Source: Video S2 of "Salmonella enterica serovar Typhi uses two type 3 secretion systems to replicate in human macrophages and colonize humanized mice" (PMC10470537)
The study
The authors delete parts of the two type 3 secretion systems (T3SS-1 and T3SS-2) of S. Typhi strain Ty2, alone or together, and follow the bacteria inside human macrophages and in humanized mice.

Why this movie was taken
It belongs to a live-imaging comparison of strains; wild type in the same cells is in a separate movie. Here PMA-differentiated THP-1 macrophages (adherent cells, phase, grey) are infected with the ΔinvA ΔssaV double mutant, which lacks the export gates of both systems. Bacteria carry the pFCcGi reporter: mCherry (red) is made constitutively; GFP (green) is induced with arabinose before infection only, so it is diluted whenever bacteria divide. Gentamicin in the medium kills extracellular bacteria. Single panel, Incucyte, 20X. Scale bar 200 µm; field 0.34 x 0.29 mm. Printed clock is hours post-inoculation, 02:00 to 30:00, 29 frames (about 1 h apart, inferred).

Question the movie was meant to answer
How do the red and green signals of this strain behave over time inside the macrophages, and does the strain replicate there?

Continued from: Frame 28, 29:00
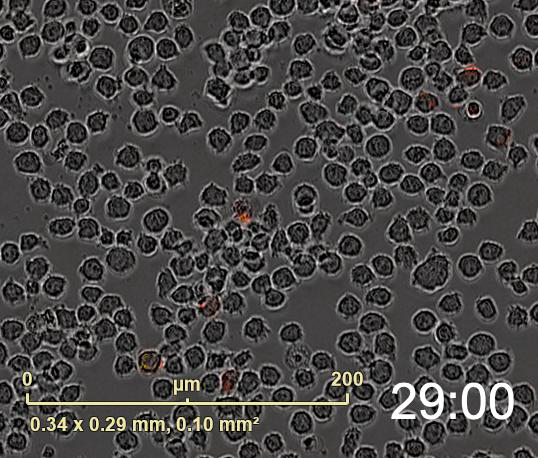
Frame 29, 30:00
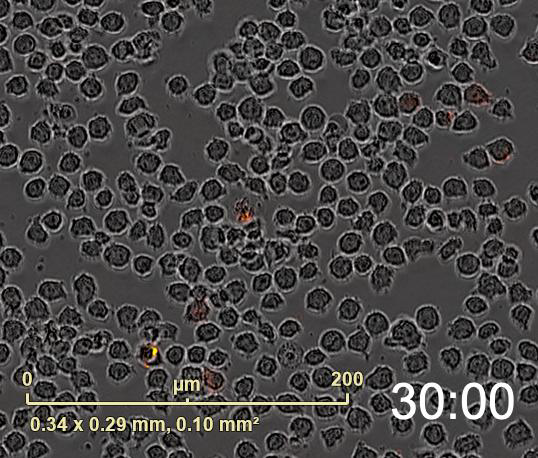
The free-edge central macrophage has almost certainly died: it has lost its remaining outline and is a speckled body that stays in place while neighbours pull back. Its bacteria remain at one margin, still mCherry-positive with a trace of GFP, and have not visibly spread to adjacent cells. The uninfected-looking speckled remnant also persists, and a smooth, pale bubble about 13 µm wide appears beside another cell without detectable bacteria. Membrane ballooning during lytic death would fit, but one frame cannot establish it.

The GFP-rich macrophage's diffuse signal resolves into a bright marginal crescent where GFP and mCherry overlap, so preloaded label survives to 30 hours. Summed mCherry there is about twice its level at 14:00 to 17:00 while GFP is roughly maintained, which fits about one division at most, or protein synthesis without division. Viability remains unknown. Two lower hosts show weaker, diffuse mCherry, within earlier fluctuations, and about four side-edge hosts keep modest signal.

The movie ends with about eight infected sites, as at the start, although membership shifted, and the field's total mCherry has not risen. This strain persists as fluorescent bacteria without net replication, but the earlier fourfold rise in one side-edge macrophage suggests that a few hosts allow slow growth, probably offset by killing, dispersal or loss from view.

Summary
THP-1 macrophages hold Salmonella in vacuoles, where survival depends on resisting killing and remodelling the compartment. Lacking InvA and SsaV, this strain can export through neither T3SS, so it probably entered by host phagocytosis. At 02:00 about eight sites carried bacteria and most macrophages had none detectable. By 04:00 most spread macrophages had rounded, with or without visible bacteria, and they stayed mostly round while regrouping. At most sites mCherry fluctuated without lasting gain, so focus and repositioning explain the changes better than growth. One side-edge macrophage was the exception: its mCherry rose about fourfold from 09:00 to 18:00, without visible GFP, which fits slow growth. It probably broke down by 20:00, and by 24:00 four or five macrophages there were mCherry-positive. One GFP-rich site recurred through 30:00, consistent with little division. A central infected macrophage probably died between 27:00 and 30:00. About eight sites remained, with changed membership and no net gain in mCherry.

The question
The movie answers mostly no, with an exception. Total mCherry did not rise (02:00 to 30:00), whereas the same measurement in the study's wild-type movie gives about a fivefold rise over the same hours. GFP was already weak at most sites by 02:00, so dilution could not be followed there; killed bacteria can also lose GFP before mCherry (PMC11150401). GFP recurred in one macrophage (10:00, 17:00, 22:00, 30:00) and intermittently in a central one, supporting little division in those hosts. The side-edge host (09:00–19:00) suggests that rare cells permit growth without either T3SS. In other work, a Typhimurium strain lacking both systems replicated in a small fraction of macrophages, in human ones only with added glycerol (PMC13349091). Few infected cells, hourly sampling, shifting focus and lack of a viability marker limit the answer.

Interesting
1. One side-edge macrophage gained mCherry at most hourly steps while an infected neighbour stayed flat. Confidence that the gain is real is good; that it is growth, moderate, because focus or uptake of more bacteria could contribute. Tracking many infected cells with confocal stacks and a viability reporter would show how often this strain grows and in which hosts.

2. The GFP-rich bacteria had about twice as much mCherry at 30:00 as at 14:00–17:00, with GFP roughly maintained. That fits about one division, or non-dividing bacteria still making protein, although focus contributes. Confidence is low. Re-inducing GFP with arabinose inside hosts, with bacterial counts per cell and heat-killed controls, would separate these.

3. Macrophages without detectable bacteria rounded by 04:00, as they also do in the wild-type movie, so neither T3SS need be responsible. The cause is unknown: a shared signal such as LPS or cytokines, or medium change and gentamicin. Mock infection, killed bacteria, conditioned medium and TLR4 blockade would separate these.

4. Several side-edge macrophages became mCherry-positive after the loaded host was lost around 20:00, with regional mCherry roughly conserved that hour. Neighbours may have taken up bacteria or debris, but drift also fits. Imaging every few minutes with labelled donor macrophages, a membrane-integrity dye and phagocytosis inhibitors added after infection would test transfer.

